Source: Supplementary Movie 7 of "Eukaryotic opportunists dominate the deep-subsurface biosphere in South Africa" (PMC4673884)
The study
The authors filter fissure water flowing from boreholes in South African gold mines, identify the organisms they recover, keep some of them in dishes with fissure water and biofilm, and film boreholes and cultures.

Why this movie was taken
It is a closer view of a culture also filmed as a whole dish. It shows a side part of a 9 cm Petri dish holding biofilm from the Kopanang mine (borehole 1.4 km deep) with its bacteria and the small annelid worm Aeolosoma hemprichi. A companion movie shows Kopanang biofilm with nematodes instead. Single panel, camera on a stereomicroscope; no stain or fluorescent marker is mentioned. The caption gives one frame per minute for 24 h, but the file has only about 354 distinct frames, so the real time between frames is unsure. No clock or scale bar is visible in the first and last frames.

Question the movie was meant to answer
What happens to the biofilm over time in a dish with A. hemprichi, and what part, if any, do the worms play?

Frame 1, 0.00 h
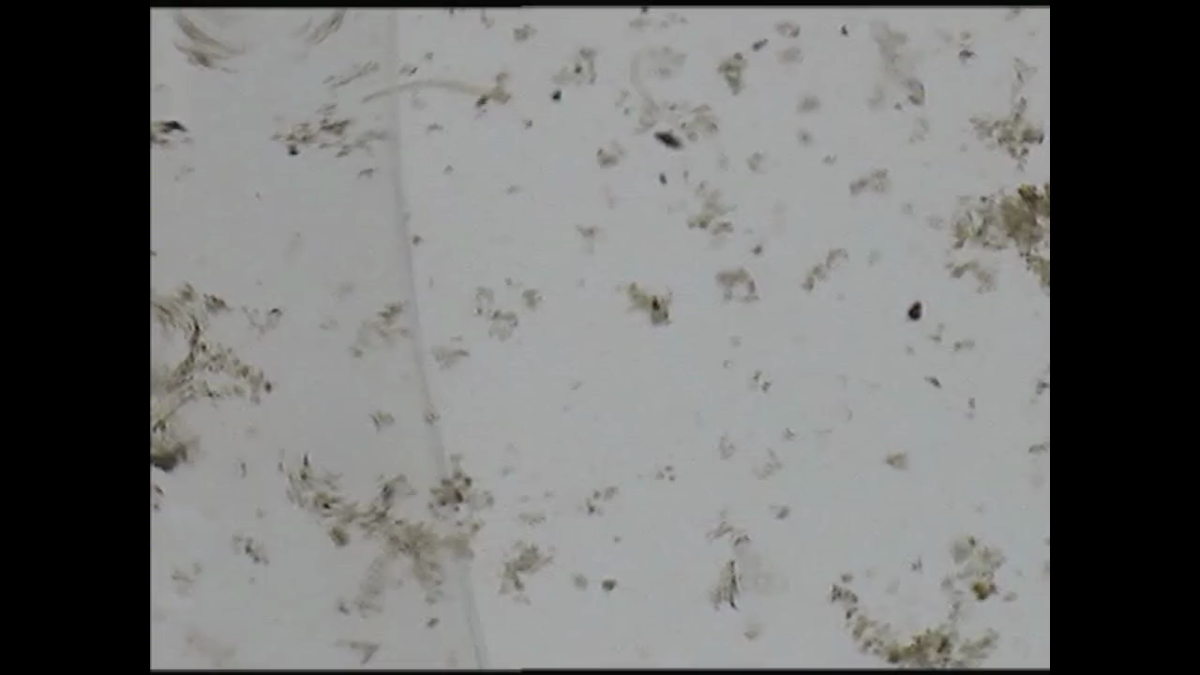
This dish holds a small grazing food web taken from deep rock: bacteria embedded in their own sticky extracellular polymers, with the annelid *Aeolosoma hemprichi* living among them. In surface waters, aeolosomatids glide on the cilia beneath the head lobe and sweep bacteria and loose detritus into the mouth. A close relative, *A. viride*, multiplies by paratomic fission at its hind end, which can leave a chain of joined offspring (PMC6305377). The worms could therefore act on biofilm in two opposing ways, eating and breaking it up, or dragging pieces together and binding them with mucus and faeces. The bacteria could also change it unaided, by growing, making matrix or shedding cells, and flocs can drift or settle passively. Without a worm-free dish in this view, a worm effect has to be argued from contact and timing.

At the start the biofilm is fragmented. Many small, ragged flocs lie apart with bare floor between them, and only a few larger clumps sit near the dish wall and at the opposite side. The brownish tint and dense dark grains probably reflect trapped mineral, perhaps iron oxides, though contrast here is only absorption and scattering. A pale, slender, curved body touching a floc near the wall could be a worm, but a single frame cannot separate it from a biofilm strand; movement will decide.

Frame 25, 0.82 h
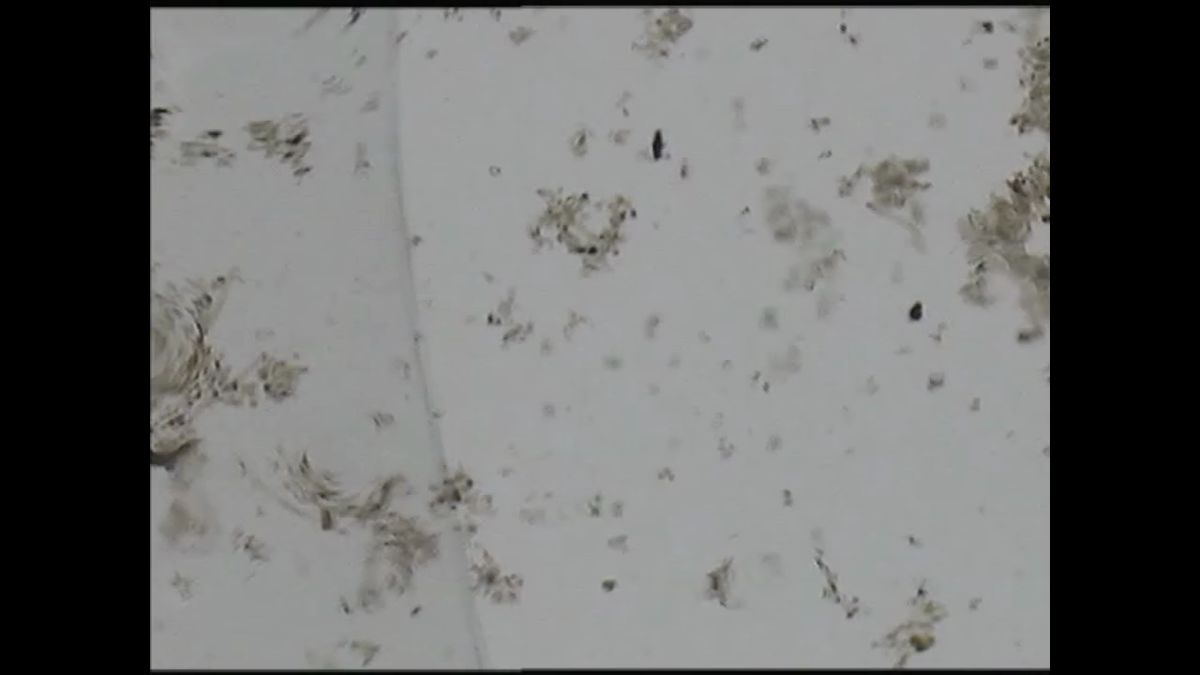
The worms are already rearranging the biofilm, gathering some pieces and displacing others. Pale, slender bodies change posture and place between frames, and several appear at once around 0.41 h, so they are *A. hemprichi*, and the one suspected at the start was almost certainly a worm too. Some touch flocs directly: one extends from the central cluster and another from the floc near the right-hand clump.

A worm lies along the central flocs at 0.07 h and by 0.14 h they have joined; by 0.54 h the cluster had shifted and opened into a ragged crescent. A compact floc also formed near the right-hand clump, while the lower-right arc lost much of its material. Joining within minutes is too fast for bacterial growth; existing matrix is being moved, probably by ciliary currents and body contact, and sticking where polymers meet.

A dark grain and several small flocs stayed put nearby, which argues against uniform flow. Some blurred flocs are lifted biofilm in transit rather than drifting scraps: at 0.75 h one at the wall line has a worm running through it, and by 0.82 h a similar piece lies against the clump outside the wall. Others appear and vanish with no worm visible, so drift may still contribute. Feeding cannot be resolved.

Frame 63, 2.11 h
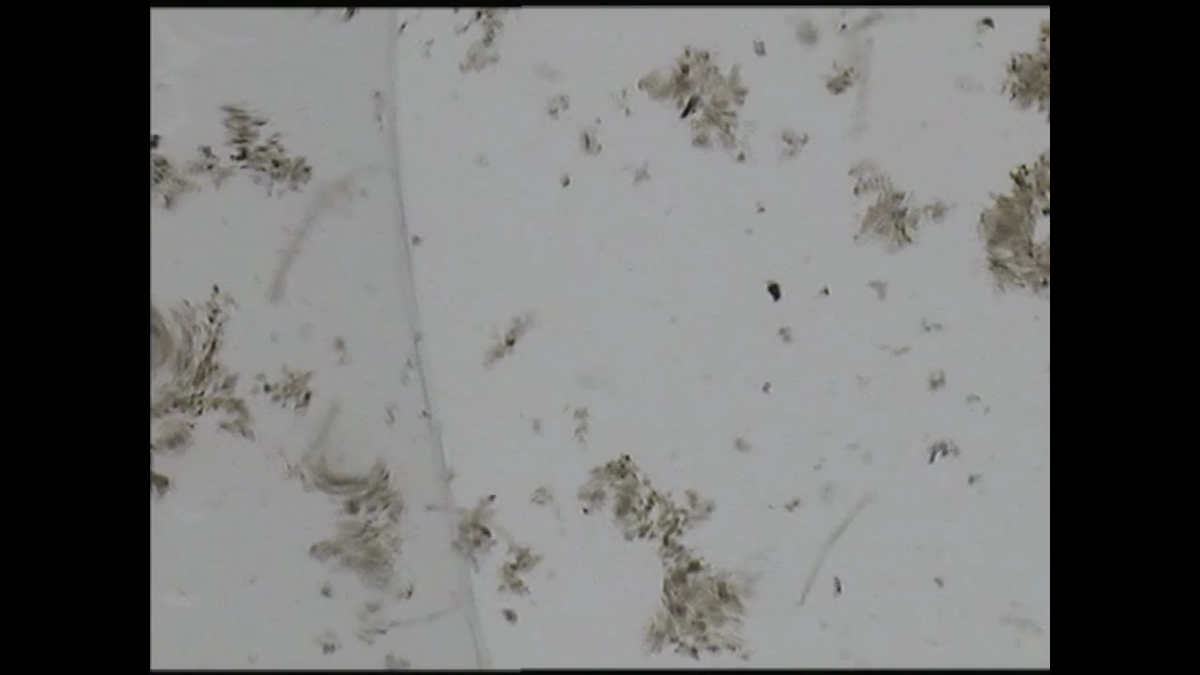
The worms gather biofilm pieces into fewer, larger clumps that now move as units, and small flocs are caught being carried. Around 1.46 h the central crescent is gone, and a compact clump sits beside the elongated dark grain, probably the same material displaced and folded together. By 1.90 h that clump has shifted again with the grain riding in it, so the sticky matrix holds mineral and cells firmly enough to travel together.

The movement is stop-and-go and local. The second dark grain, static until 1.22 h, then moved the other way while small floor particles nearby stayed put. That fits intermittent pushes or pulls better than steady flow. A lifted, blurred floc has a worm beside it at 1.50 h, and at 1.56 h a worm runs into another just short of the central clump. Worms also lie against several large clumps, including a slender body projecting from the right-hand one at 1.63 h, but none is caught hauling a whole clump.

Much loose floc has cleared from the centre, by collection, settling, export or feeding. Separate pieces in view have fallen from about 107 to 86 since 0.82 h while total biofilm area has not fallen, so rearrangement outweighs loss. A large lower clump left view by 1.50 h and a two-lobed one appeared by 1.84 h, so visible biofilm does not measure growth.

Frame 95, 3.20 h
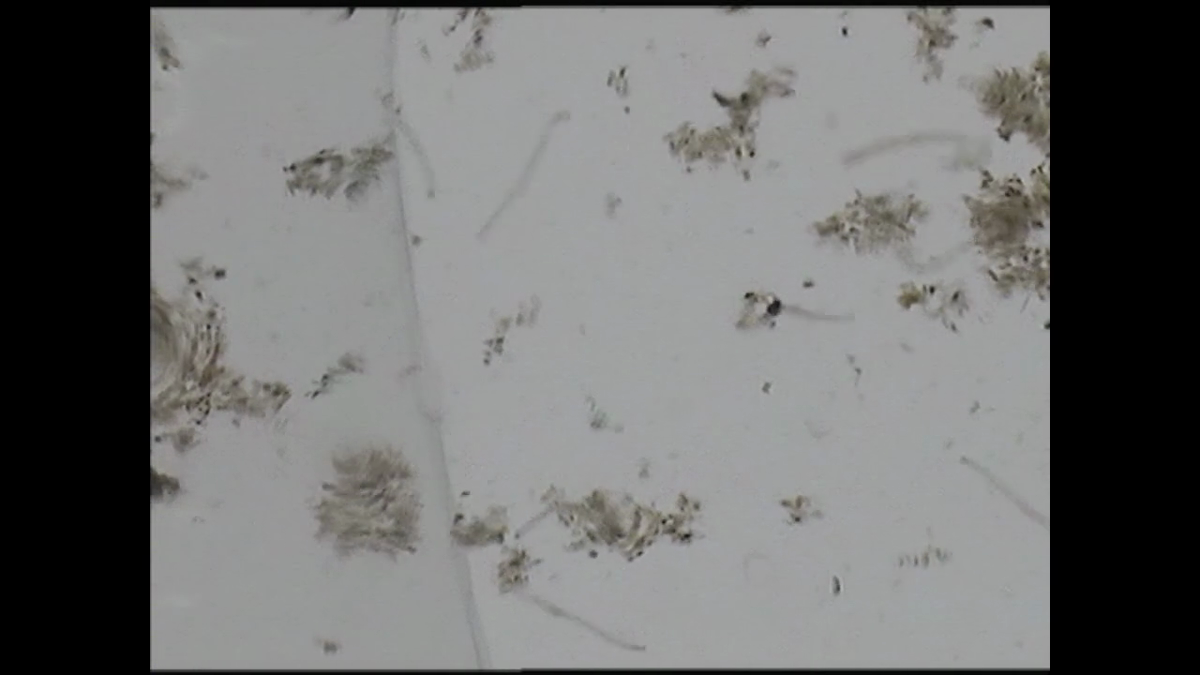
The worms now pull biofilm apart as well as gather it, so clump size reflects a balance between sticking and tearing. The two-lobed lower clump pivots at its joint by 2.28 h, has a worm projecting from it at 2.48 h, and is stretched to a thin neck with a worm alongside the upper lobe at 2.65 h. Several worms crowd beside the neck at 2.72 and 2.79 h, and a piece at its base is already lifted out of focus. By 2.86 h the lobes have parted. The torn-off mass, probably most of the lower lobe, does not settle: it travels about a quarter of the field's width, with a worm alongside at 2.92 h, and leaves view between 3.06 and 3.13 h. So the loss is export, and stretching before failure suggests a cohesive, deformable matrix.

The clump outside the wall line is static until 2.92 h, then has turned and shifted at 2.99 h with a worm curved around it, and later shifted again. The dark grain also gains a floc by 2.72 h and has a worm extending from it at 3.20 h, while a small floor particle nearby stays put. This strengthens the case against uniform flow, though the force itself and feeding remain unresolved.

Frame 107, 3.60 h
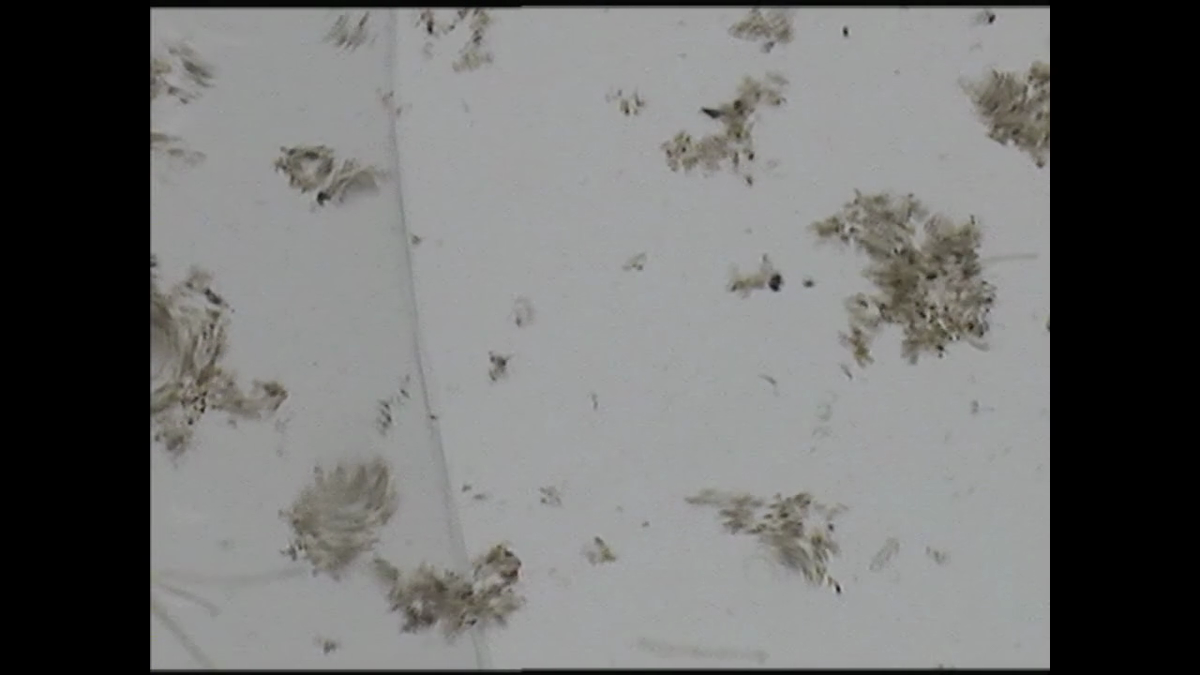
Aggregation now outpaces tearing on the right: the worms are probably helping merge three separate biofilm pieces into one large clump. A small floc reorients and shifts by 3.40 h. The larger clump creeps toward it from 3.47 h, with a worm beside its advancing edge at 3.54 h, then moves much farther by 3.60 h and meets both this floc and the upper floc, which hardly moved. A worm projects from the far side, where it could be pushing or merely passing. Contact between sticky matrices would explain the sudden joining without growth.

Timing again favours worms. The lower clump holds its place until 3.47 h, when a worm lies at its right end; at 3.54 h a displaced, loosened clump, probably the same one, has a worm extending from it. The clump outside the wall line turns at 3.54 h, just after a worm reaches its edge.

The compact clump at the lower wall line, new at 3.60 h, has an uncertain origin. A dark fleck along one worm at 3.47 h might be gut contents, but ingestion is not shown.

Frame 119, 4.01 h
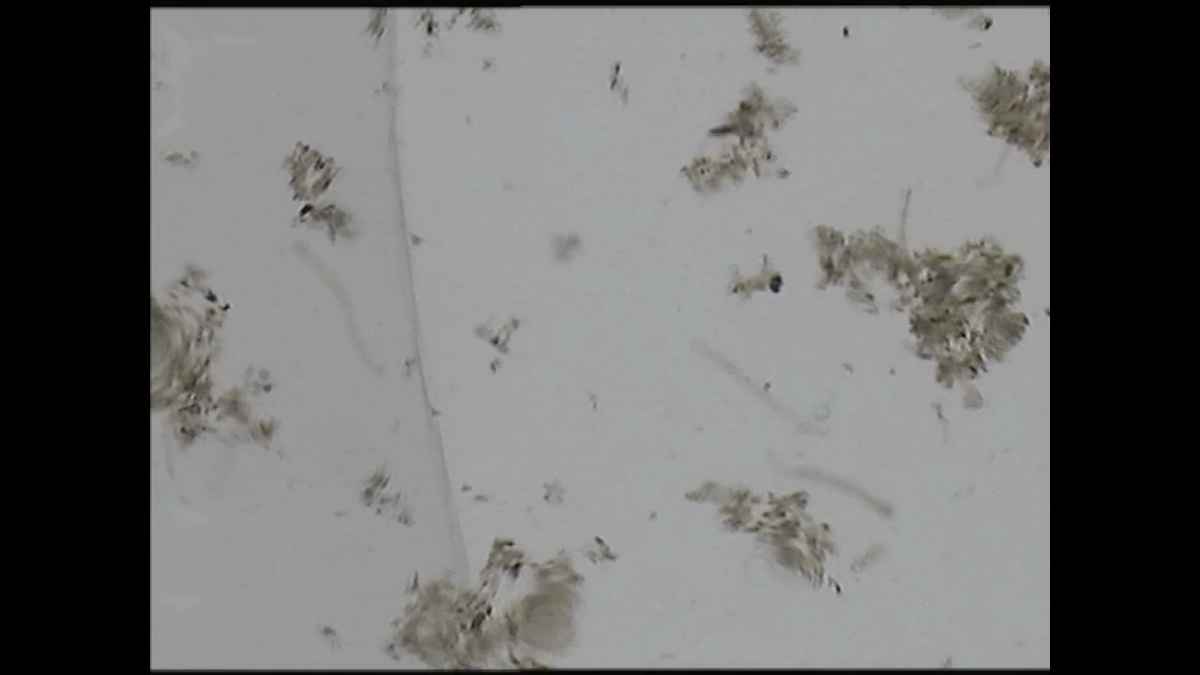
The worms keep remodelling biofilm after it joins. Near the lower wall line, the two neighbouring clumps meet by 3.67 h with worms at their edges. By 3.81 h the joined mass has moved across the wall line, and by 3.88 h it has opened into two connected lobes, one rounded with whorled texture, perhaps from turning.

The large right clump tightens until 3.74 h. At 3.88 h it extends an arm to a small dark particle, static until then. By 3.94 h the arm has folded into a loop and the particle is gone, so the matrix probably picked it up. Worms project from opposite sides; by 4.01 h the clump is drawn out away from the untouched grain-bearing floc beside it, a worm at the narrowed junction.

The upper clump with the elongated grain holds still until a worm extends from it at 3.88 h, then reshapes and shifts. The lower-right clump stays put despite worm contact at 3.94 h, so contact alone is insufficient; purchase or adhesion probably matters.

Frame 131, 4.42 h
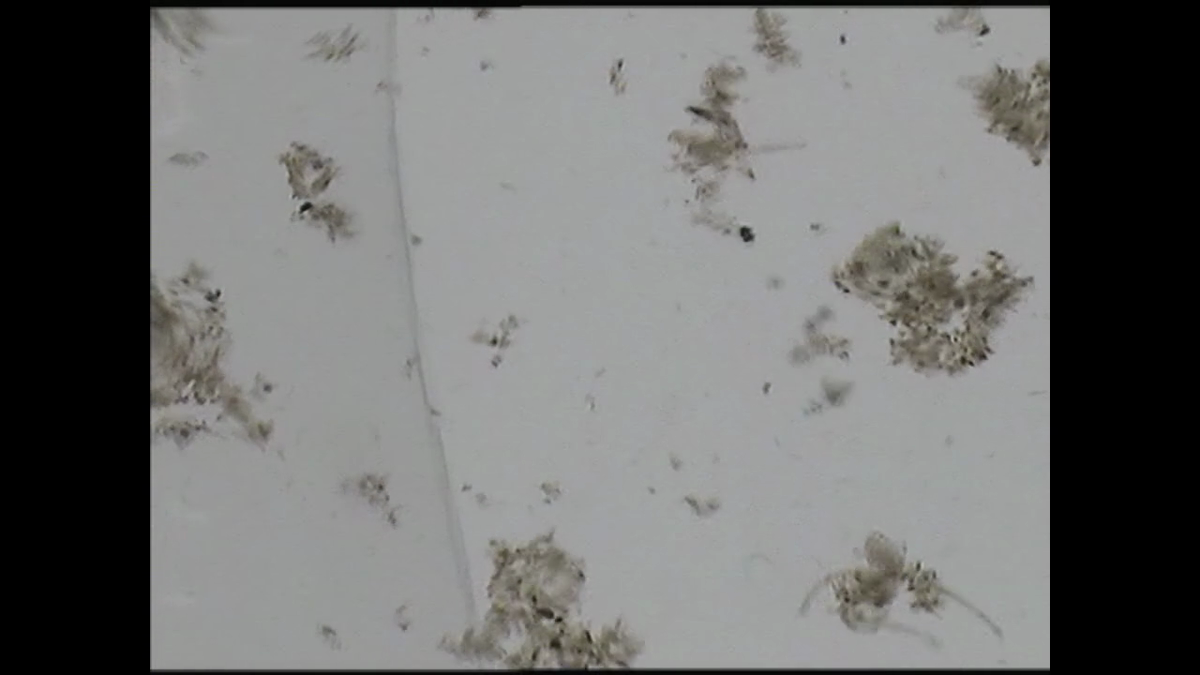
The worms now appear to carry biofilm, giving the clearest case yet for active transport. A small, out-of-focus floc, probably lifted off the floor, leaves the wall line after 4.15 h and crosses toward the right clump in successive steps. A worm projects from its leading side at 4.28 and 4.35 h, as if towing it, while neighbouring flocs stay put. By 4.42 h similar blurred pieces lie beside the right clump, probably the same material delivered there.

The lower-right clump, which earlier resisted contact, sheds fragments and reshapes once worms reach it at 4.15 h. By 4.35 h it has travelled well away, leaving a scrap behind, and at 4.42 h several worms protrude from it. Combined force or better purchase may be what was missing.

The right clump folds its arm in, reopens, then folds again, so its matrix stays pliable. The grain-bearing floc reaches the upper clump's lower edge by 4.15 h, then stops. That clump turns only at 4.42 h, with a worm projecting. Feeding remains unseen.

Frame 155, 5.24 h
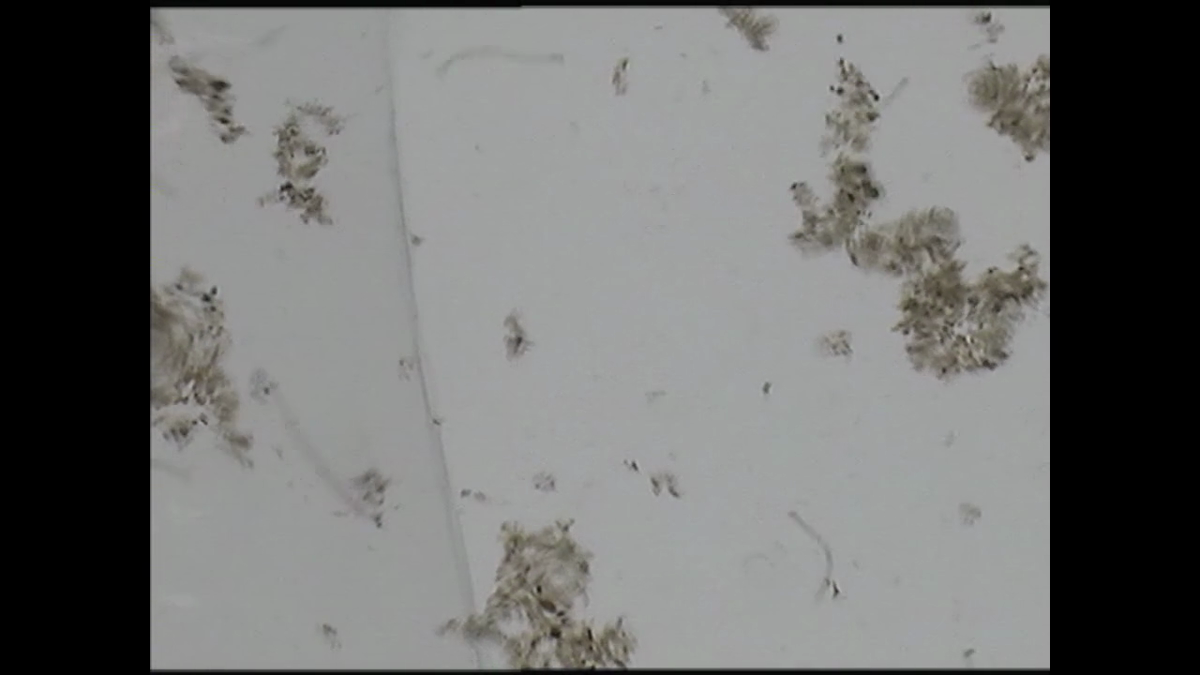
The worms probably help bring two long-separate biofilm clumps together, and the first contact fails before a second one follows. The upper clump swings closer by 4.49 h with the trailing dark grain drawn into it, then lies lengthwise at 4.69 h with a worm at its far end. At 4.83 h worms span the gap, and at 4.90 h drawn-out matrix bridges it beside them. By 4.96 h that bridge has thinned and the gap reopened, so brief contact did not bind the clumps. The upper clump then folds compactly by 5.10 h as the right clump's upper lobe stretches out; by 5.24 h they touch again. The added upper stretch, with a worm projecting, may be unfolded matrix or a newly arrived floc.

The worm-laden lower-right clump reaches the view's edge by 4.56 h and is gone by 4.62 h, so export, rather than feeding, explains that loss. The blurred flocs I thought delivered are mostly gone by 4.56 h; some may have joined the right clump, but lasting attachment is unproven.

The lower wall clump barely changes despite worms beside it, again showing contact alone is not enough.

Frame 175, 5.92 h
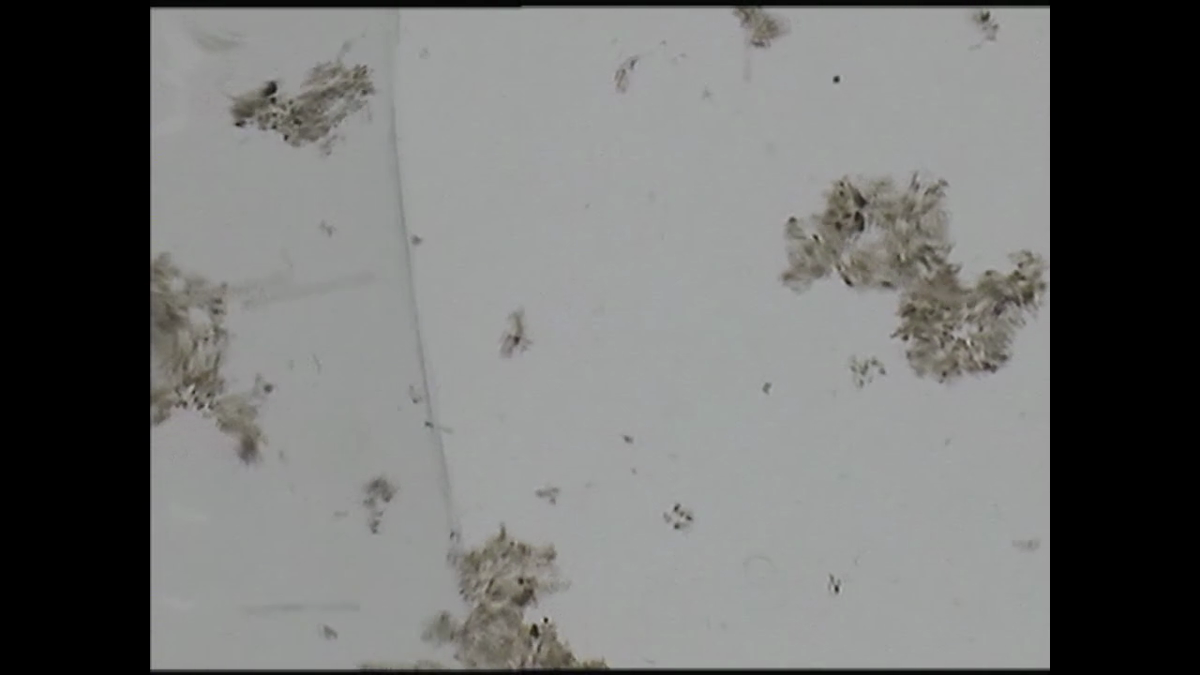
The worms probably continue consolidating the biofilm. Outside the wall line, the looped clump holds still until 5.30 h. At 5.37 h a worm bridges it and the corner floc, and the end of its loop smears, so it is moving during the exposure. At 5.44 h it is folded and shifted, with one worm apparently projecting from it and another curved below. By 5.51 h only a scrap remains there, and a blurred, larger clump has replaced the corner floc. This mass, probably both pieces merged, has a worm projecting at 5.58 h, stretches out at 5.64 h, moves back toward the wall by 5.78 h, then rests. The join itself was not caught.

On the right, the long upper stretch folds into its clump by 5.30 h, so much of it was pliable, attached matrix. The union made at 5.24 h persists while its upper lobe reopens by 5.92 h, suggesting that the adhesion survives remodelling. The lower wall clump, previously resistant, reshapes after worms touch it and shifts up to the wall line without yet clearly crossing it.

Several worms cross bare floor at 5.85 h while nearby grains stay put, so transport remains local. The upper-right clump leaves view by 5.92 h, another apparent export rather than feeding.

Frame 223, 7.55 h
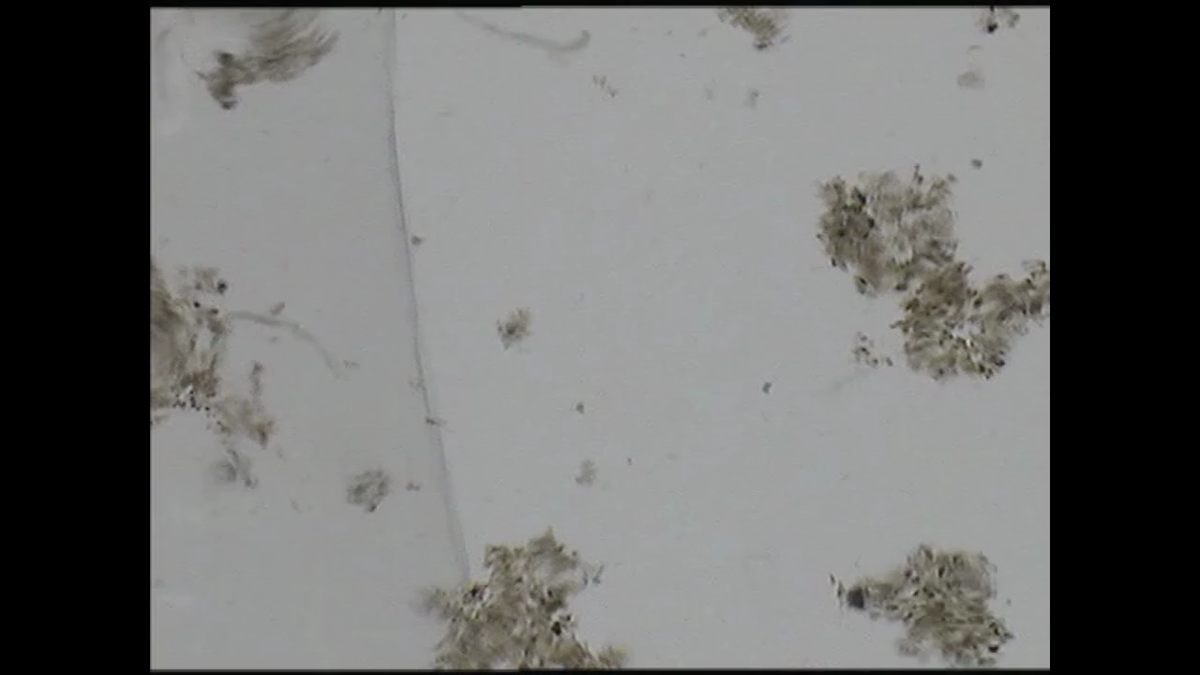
The worms probably keep gathering loose biofilm while compacting what is already joined. A clump enters the lower-right area by 6.46 h, taking in or hiding the small grain floc that lay there. A worm stretches from it to a loose floc near the edge, probably the pale one resting there at 6.19 h. By 6.73 h that floc has gone, though its capture was not seen. The clump advances fully into view by 7.55 h, so its arrival is import, not growth.

The small central floc holds its shape until a worm touches it at 7.00 h, then rounds up by 7.27 h. The joined right clump stays intact as its open upper lobe closes by 7.55 h, and the lower wall clump spreads over the wall line, then folds back in. A floor grain beside the right clump never moves, and the loose floc there only changes outline.

Transient discs of concentric streaks appear over the left clump at 6.73 h and over the right clump's lower and then upper lobe at 6.93 and 7.00 h. They could be worms coiled in or over the matrix, or matrix turning during the exposure; bubbles remain possible. Feeding is still unseen.

